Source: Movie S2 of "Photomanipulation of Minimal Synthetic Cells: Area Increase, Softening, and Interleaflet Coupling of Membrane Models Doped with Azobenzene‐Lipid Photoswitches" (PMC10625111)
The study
The authors make giant unilamellar vesicles (cell-sized artificial lipid membranes, no living cells) from the ordinary lipid POPC mixed with azo-PC, a phospholipid with an azobenzene in one tail. UV light (365 nm) switches azo-PC from its trans to its cis form; blue light switches it back. They test how this affects membrane shape and physical properties.

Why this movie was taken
It is part of the basic description of how azo-PC vesicles respond to UV. It shows one vesicle of azo-PC and POPC at 50:50 mol%, initial radius about 12 µm, in phase contrast. No fluorescent dye is used in the phase-contrast observations, to exclude dye effects; the different sugar solutions inside and outside give the vesicle its contrast. Real-time video, 50 frames per second, about 35 s; a printed clock gives seconds, and the label "UV illumination" marks when UV is on. No electric field is mentioned for this movie. No scale bar is visible in the two frames checked.

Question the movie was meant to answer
Does the vesicle's shape, outline or size change when UV is applied, and if so, how and how quickly?

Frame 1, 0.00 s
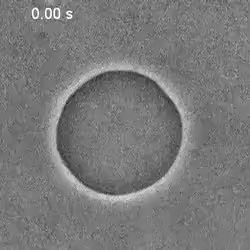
The vesicle is a closed bilayer, a few nanometres thick, made half of POPC and half of azo-PC, enclosing one sugar solution and suspended in another. With no cytoskeleton or proteins, its shape depends on membrane area, enclosed volume, bending stiffness and tension. Water crosses the bilayer far more easily than sugar, so osmotic balance should hold the volume nearly constant over seconds. Before UV, azo-PC is presumably mostly trans, with a fairly straight tail that packs closely against its neighbours. UV should bend that tail into the cis form, which in other azo-PC membranes takes up more area and softens the bilayer. Extra area around a fixed volume cannot stay a tight sphere, so the experiment asks whether the outline ripples, deforms or grows, and how fast.

No UV label is present yet, so this is the resting state. The vesicle is nearly spherical and its membrane is continuous, with no visible buds, tubes or internal vesicles; the sugar difference still sets the interior off from the surroundings, so the contents appear to be retained. The contour is gently flattened in places, notably along the lower left, probably because thermal bending is drawing on a little spare area at low tension. One frame cannot separate such fluctuations from a fixed shape.

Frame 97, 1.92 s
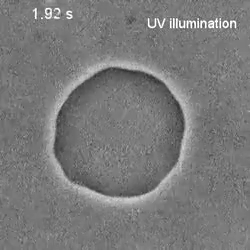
The membrane has gained slack within about 0.2 s of UV. Before UV, the gentle flattenings shifted around the rim while the outline stayed smooth and nearly round, which settles the earlier question: they were thermal fluctuations of a mildly slack membrane, not a fixed shape. UV starts just after 1.74 s. By 1.86 s the rim has already moved, and by 1.92 s the contour breaks into several blunt crests with flat or slightly inward-bowed stretches between them, most clearly at the lower left, well beyond the earlier flicker.

Probably many azo-PC tails have already bent to cis, so each lipid occupies more area. The enclosed volume can hardly change so fast, leaving surplus membrane to ripple at lower tension; softening may add to this, but the outline cannot separate the two. The vesicle spans about 4–5% more both ways and its cross-section is already about 9% larger, so the body itself has widened rather than just sprouting crests. At this speed that probably means flattening out of plane, not swelling; osmotic inflation would also pull the membrane taut. The interior keeps its contrast, so no gross leakage is evident.

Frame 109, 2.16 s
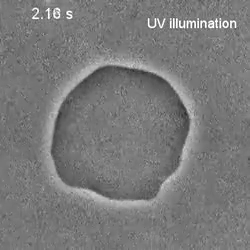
The membrane keeps gaining slack and now folds inward. By 2.16 s, about 0.4 s into UV, the inward bow at the lower left has deepened. A second fold has formed at the lower right, where the rim was nearly flat until 2.04 s, bowed slightly by 2.10 s and made a sharp notch beside a blunt corner by 2.16 s. The lower-left bow persists throughout while the new fold appears in about 0.1 s, so slow, broad deformations coexist with fast, local ones.

More azo-PC is probably reaching cis, adding area that the trapped volume cannot fill. With tension very low, bending stiffness alone resists such tight curves, and a softened bilayer would resist less; whether this fold is thermal or driven buckling remains open. The outline is now about 12% wider and 8% taller than before UV, and its enclosed cross-section about 19% larger, far more than the crests alone could add. The floppy vesicle is therefore probably flattening out of plane, since water could hardly enter this fast. The rim stays continuous and the interior contrast persists, with no detached buds.

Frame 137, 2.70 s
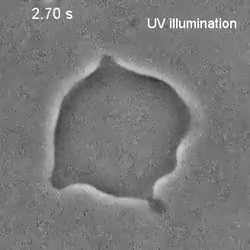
The vesicle is now pushing its surplus membrane outward into buds, within about 0.95 s of UV onset. The blunt corner beside the lower-right notch becomes a point by 2.34 s and a tapered protrusion by 2.46 s. From 2.52 s its base narrows, leaving by 2.70 s a dark bud roughly 2–3 µm across (scaled from the initial radius), apparently still joined by a neck. The top crest sharpens into a second, shorter tip, the lower-left corner becomes pointed, and the membrane between them bows inward.

This persistent, one-way growth favours driven shape change over thermal flicker, so the earlier inward fold is better read as the flank of a forming bud. The cross-section stops growing at about 2.3 s, near 21% above its starting value, and eases to about 18% as membrane starts moving into protrusions. A small bud stores much area with little volume, suiting a membrane still expanding around a trapped interior. Its outward direction probably reflects slightly more area in the outer leaflet than the inner, though the cause cannot be seen. The bud is as dark as the interior, suggesting it holds the same solution; the main vesicle shows no gross leakage.

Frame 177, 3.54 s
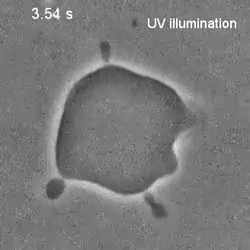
The vesicle is now packing surplus membrane into outward buds at several sites. By 2.88 s the top tip has rounded into a small bud, and the lower-left corner is pinching at its base. That corner becomes a nearly spherical bud about 3.5 µm across by 3.12 s, then barely changes. The top and lower-right buds instead lengthen, into a short rod and a two-lobed chain. On the right, another crest sharpens to a point by 3.36 s and tapers outward.

A 3.5 µm sphere carries roughly 2% of the original vesicle's area but only about 0.3% of its volume, so budding is an efficient store for expanding membrane. Consistent outward growth strengthens the case for an outward curvature preference, probably from unequal leaflet areas. These necks are too narrow to resolve, but the buds stay beside the body, so fission is not shown. Meanwhile the body's cross-section falls from about 16% above its starting value at 2.70 s to about 5% by 3.54 s. The buds hold far too little solution to account for that, so the body, having given up its slack membrane, is probably becoming less flattened and taller out of plane. Its persisting contrast argues against gross leakage.

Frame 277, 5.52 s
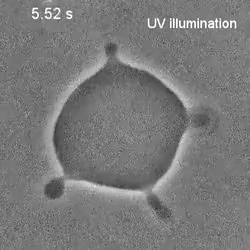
The vesicle has shifted from rapid crumpling to slower rearrangement, and its main body is rounding up. The deep right-hand fold shallows by 3.84 s and is nearly gone by 4.50 s, and the bottom rim straightens. The right-hand protrusion becomes a fourth, out-of-focus bud with a narrowed base by 5.52 s. Photoconversion is probably nearing its steady state, so little new area is being added while buds hold much of the surplus.

The buds are not simply growing. The lower-left bud barely changes and the lower-right chain smooths into a rod, while the top rod shortens from about 4.86 s into a 2 µm sphere. By 5.52 s the body rises into a broad cone beneath it. This opening neck shows that the top bud stayed connected, and suggests membrane flows back as well as out. Outward curvature preference may be relaxing as leaflet areas rebalance, though rod tilt could exaggerate the shortening. Persisting contrast still argues against gross leakage.

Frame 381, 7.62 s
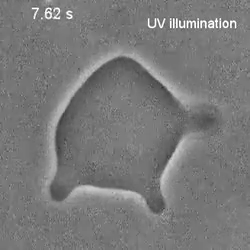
The vesicle is taking its buds back into the main membrane while UV stays on. The top bud's neck widens by 5.88 s, and the bud flattens into a cone by 6.54 s and a smooth apex by 6.90 s. The lower-right rod shortens into a rounder bud by about 6.9 s. By 7.62 s it and the lower-left bud have become broad-based lobes, and the out-of-focus right bud has a wider base. These buds were therefore still connected.

The surplus area has not vanished: the body becomes angular, with inward-bowed bottom and lower-right sides, so the earlier rounding was temporary. Shrinkage would instead pull it toward a taut sphere. More likely the outward curvature preference is fading, probably as lipids redistribute between leaflets, though the cause is not visible. In membrane theory, smaller buds need stronger preference to keep narrow necks, which fits the 2 µm top bud opening before the 3.5 µm one. Interior contrast persists.

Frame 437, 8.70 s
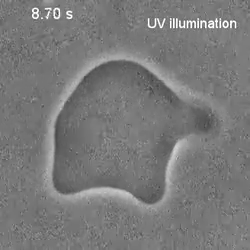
The vesicle continues reabsorbing its buds under UV, trading small, tightly curved protrusions for broad bends of the whole body. The lower-left bud loses its waist and becomes a plain corner by 8.34 s, then rounds as the left flank straightens. The lower-right bud shortens and widens into a blunt lobe by 8.70 s. The right bud persists longest, but its neck opens and by 8.70 s its upper flank runs smoothly into the body. The apex rounds too.

This further supports a fading outward curvature preference, probably from leaflets rebalancing: without it, tight curvature costs bending energy and the membrane spreads it out. Whether lipid redistribution or drag from the surrounding water sets the pace cannot be told. Although retracting lobes reduce the height, the whole outline, buds included, grows from about 16% to 24% above its starting cross-section. Membrane returning from buds makes the body slack again, so it probably flattens once more and spreads in this plane. The bottom and lower-right sides still bow inward, as expected of surplus area. The rim is now only about 60% as dark as before UV; thinner, tilted or defocused flanks would do this, so the remaining contrast rules out only complete mixing.

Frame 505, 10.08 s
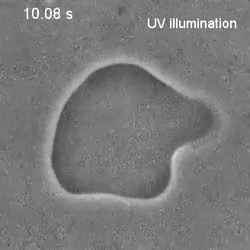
The vesicle has now drawn all its buds back into the main membrane and is merging the broad bends left behind. The last one, on the right, loses its waist by 9.18 s and passes through a tapered cone. By 10.08 s it is a wide, blunt lobe with a sharper edge, so its contents are openly continuous with the body. The lower-right lobe shortens as the inward-bowed bottom flattens to nearly straight, mostly after 9.2 s. The apex sharpens briefly and then rounds again, which looks like slack-membrane flicker.

The lower-right side still folds inward beneath the right lobe, now as a shorter, tighter notch, so the membrane remains slack. The bilayer is probably lowering its bending energy by replacing many bends with fewer, larger ones. The outline's roughly 6% loss of height mainly reflects lobe retraction. Surplus area could also lie above or below this plane, so a more compact outline is not evidence of area loss. The interior stays dark against its surroundings.

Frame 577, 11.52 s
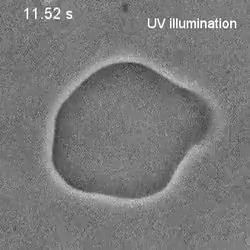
The vesicle is unfolding its last strong inward bend, leaving a compact body with a few shallow bends. The notch under the right lobe opens steadily from 10.08 s and is a shallow hollow by 11.04 s. It then varies only slightly, while the lobe broadens into a blunt shoulder and the bottom rim bows gently outward by 11.52 s.

With no bud necks left to hold tight curvature, bending stiffness probably drives this smoothing while water drag slows it. Thermal flicker rides on top: the lobe tip sharpens around 11.04 s and rounds again, and a corner comes and goes on the upper left flank. Such mobile, blunt corners show that the membrane is still slack under UV.

The overall height and width hardly change, so filling the notch enlarges this cross-section by about 4%, to roughly 30% above its starting value. At nearly constant volume, contents must then move into this plane while the body becomes thinner above and below it. That fits flattening of a slack vesicle, whereas swelling on this scale would pull the membrane taut. The persisting interior contrast again gives no sign of gross leakage.

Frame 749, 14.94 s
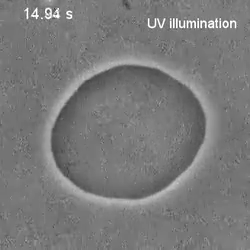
The vesicle completes its return to a smooth, closed body, losing the last local bends and settling into a slightly tilted oval. The hollow beneath the right shoulder disappears quickly, leaving a nearly straight flank by 12.12 s. The blunt point above it then takes roughly two seconds more to round off, and by 14.40 s the contour is convex almost everywhere. Narrow bends displace little water and should relax faster than whole-body deformations, so this order fits bending stiffness working against viscous drag.

The membrane is probably still slack: the upper right flank flattens around 13.80 s and fills out again, and the final oval remains about 15% wider than tall with faint, shifting facets. UV stays on, so azo-PC is probably still largely cis. Its surplus area may now sit in one broad deformation, such as flattening toward the chamber floor, and in thermal undulations, though this single plane cannot show that. Loss of membrane area cannot be excluded, but no fragment is seen leaving, and the interior contrast persists.

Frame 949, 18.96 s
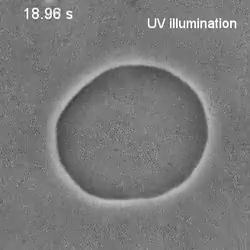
The vesicle has reached a fluctuating state under continued UV: its average shape holds while its membrane keeps undulating. The lower right flank bows slightly inward around 16.32 s and is rounded again by 16.98 s. The upper right then flattens around 17.64 s, and by 18.96 s the straightest stretch lies on the upper left flank. These shallow bends come and go at different places without growing or pinching, as expected from thermal bending of a slack, low-tension bilayer; a taut one would suppress them.

The height is unchanged, the roughly 2% narrower width is within this flicker, and the cross-section stays about 32% above its starting value, so there is no sign of further net expansion or swelling. Azo-PC is probably near its photostationary mix, mostly cis. No new buds form although UV stays on, which favours a transient leaflet imbalance behind the earlier budding over a lasting curvature preference of cis lipids. The broad rim undulations, a few tenths of a percent of the radius each, are little larger than before UV. The resolved bends therefore store little of the surplus area, which probably sits mainly in out-of-plane flattening, and they do not by themselves show softening. Interior contrast persists.

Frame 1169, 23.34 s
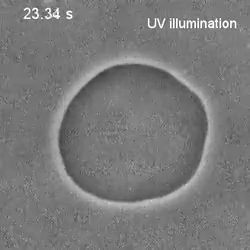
The vesicle stays in its fluctuating state under UV, now about 22 s into exposure, with no new buds or inward folds. Its slack membrane keeps exchanging shallow bends: the upper left flank is straight at 19.68 s, the lower right flattens around 20.40 s as a shoulder bulges above it, and by 21.90 s the contour is again a smooth oval. At 23.34 s the upper right is straight to faintly inward-bowed beside a blunt corner. The turnover within about a second fits thermal bending at low tension.

A slower change runs beneath this. The body gains about 3% in height and loses about 2% in width, mostly after 21 s, so the oval becomes rounder. Opposite changes in the two axes suggest a whole-body deformation, not swelling. Such modes move the most water and relax slowest, so this could be a slow fluctuation or late relaxation. The interior contrast persists, so the sugar gradient appears intact.

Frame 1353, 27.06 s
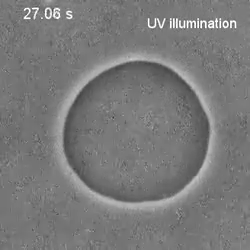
The vesicle keeps fluctuating around a compact shape, now about 25 s into UV, without buds or inward folds. The upper right hollow rounds out by 24.00 s and a blunt crest rises at the top around 25.20 s. The right flank is nearly straight at 25.80 and 26.40 s, then bulges to a blunt corner by 27.06 s below a straightened upper right. This roughly one-second turnover shows that the cis-rich bilayer probably still holds slack at low tension.

The whole-body rounding also continues. The ratio of long to short axis falls from about 1.08 at 23–24 s to 1.03 by 25–26 s and then stays there, close to its value before UV. The width falls about 5% by 25.80 s and recovers more than half by 27.06 s, but that recovery follows the new right-hand corner rather than renewed elongation of the body. Late relaxation of the oval left by the reabsorbed buds is therefore the simpler reading, with faster bends riding on it; one vesicle seen in one plane cannot exclude a slow fluctuation or a change of tilt. The cross-section stays constant to about 1%, which argues against swelling, and persisting interior contrast against gross leakage.

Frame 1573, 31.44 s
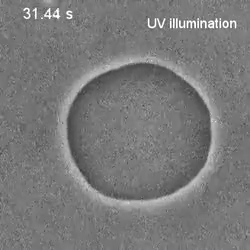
The vesicle remains in its fluctuating state almost 30 s into UV, with no buds or deep folds. The right-hand corner rounds off by 27.78 s. The upper left flank then straightens and bows faintly inward by 29.22 s, and fills out again by 30.00 s. A straight stretch appears on the lower left around 30.72 s, and by 31.44 s a shallow hollow lies just left of the top crest. Bends that keep returning and moving at this pace fit thermal undulations of a still-slack, probably cis-rich bilayer.

The body elongates slightly again and recovers: its axis ratio rises from about 1.03 to 1.07 at 29–31 s and falls to about 1.04 by 31.44 s. It stays well short of the 1.16 seen until about 21 s, so slow elliptical fluctuation now plays around a lastingly rounder outline. Height falls about 3–4%, width about 1–2%, and the cross-section drops about 2–3%, mostly between 28 and 31 s. Because both axes shrink slightly, some membrane and contents have probably shifted out of this plane; one optical section cannot exclude a small volume loss. Interior contrast persists, so gross leakage remains unlikely.

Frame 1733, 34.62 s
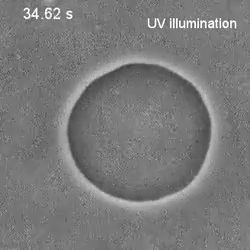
The vesicle holds its fluctuating state to the end of the movie, 33 s into UV, with no new buds or deep folds. Its slack membrane keeps passing shallow bends around the rim: the lower right flattens at 31.98 s, the bottom bows slightly inward at 32.52 s, and by 33.06 s the right flank forms a blunt corner that soon rounds off. The lower left straightens again and then fills out, while a faint hollow returns beside the top crest by 34.62 s.

The height rises about 2–3% around 33.60 s and mostly falls back, with the width almost unchanged and the axis ratio near 1.04–1.05. The slight contraction seen earlier is not recovered: the cross-section stays about 29% above its starting value and is about 28% above at the end, so a slow out-of-plane shift, or a small volume loss, remains possible. Azo-PC probably remains near its photostationary, cis-rich mix, so UV leaves a lasting surplus of area, whereas the outward curvature preference behind budding was transient. The rim is again about 85% as dark as before UV, having been fainter while the buds were being reabsorbed. Leaked sugar would not return, so that dip was probably optical or geometric, and the bilayer apparently remodelled without gross leakage.

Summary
The vesicle is a closed, fluid bilayer whose shape follows from membrane area, trapped volume, stiffness and tension. Before UV it is nearly spherical with slight thermal flicker. UV begins between 1.74 and 1.80 s; probably azo-PC tails bend to cis, each lipid takes more area, and the trapped solution cannot fill the larger envelope. By 1.86–1.92 s the outline crumples and widens, by about 2.3 s its cross-section is some 21% larger, and by 2.70 s an outward bud has formed. By 3.54 s there are three buds and the body's cross-section has fallen back to about 5% above its start; a fourth protrusion pinches at its base by 5.52 s.

From about 5 s, with UV still on, the necks open. The membrane takes back all its buds by 10.08 s, so they had stayed connected, and the cross-section grows again to about 30% above its start by 11.5 s. Broad bends smooth out, and by 14.40 s the body is convex almost everywhere. It then fluctuates as a compact oval that becomes rounder between about 21 and 26 s. Rim contrast dips during reabsorption and largely recovers, so gross leakage is unlikely.

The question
Shape and outline: clearly yes. The rim deforms within about 0.1 s of UV (1.86 s), buds within about 1 s (2.70 s; several at 3.54 s), reabsorbs them by 10.08 s and is smooth by about 15 s. Two other 50 mol% vesicles in the paper's companion movie also crumple within about 0.1 s and smooth out by about 11 s, but form broad lobes without narrow-necked buds. A pure POPC vesicle held in an AC field barely changes under UV.

Size: partly. Comparing 0.00 s with 34.62 s, the vesicle is about 15% wider and 10% taller, and its cross-section about 27% larger. The cross-section rises, falls while buds hold membrane, and rises again as they return. That fits flattening of a slack vesicle better than swelling, but one plane cannot give total area or volume. The cis switch itself is inferred, and this movie has no blue-light phase to test reversibility.

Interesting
1. Budding is transient under constant UV. In the paper's AC-field movie, another 50 mol% vesicle likewise grows many outward buds and later takes them back. The outer leaflet may briefly expand more than the inner; alternatively, rapid area growth buckles the membrane before it relaxes. The reabsorption is certain, the cause is not. Flip-flop takes about an hour for a lipid analogue in DOPC [PMC6096984], so rebalancing would require faster-crossing cis azo-PC. Test: vary UV intensity, match the sugars, and measure leaflet exchange.

2. The smaller 2 µm top bud opens before the 3.5 µm one, and the largest, on the right, lasts longest. This fits a fading curvature preference, since smaller buds need more of it. Confidence is low with so few buds. Test: relate bud size to lifetime across many vesicles.

3. The outline understates the area gain. Flattening a smooth spheroid at constant volume to the final width needs only about 2–3% extra area, yet the AC-field vesicle, treated as a spheroid, shows about 3% extra area while budded and about 15% once its buds are reabsorbed. Here the resolved rim undulations are little larger than before UV, so any such surplus must lie out of plane or below resolution. Confidence is moderate. Test: side-view or three-dimensional imaging of this vesicle type.

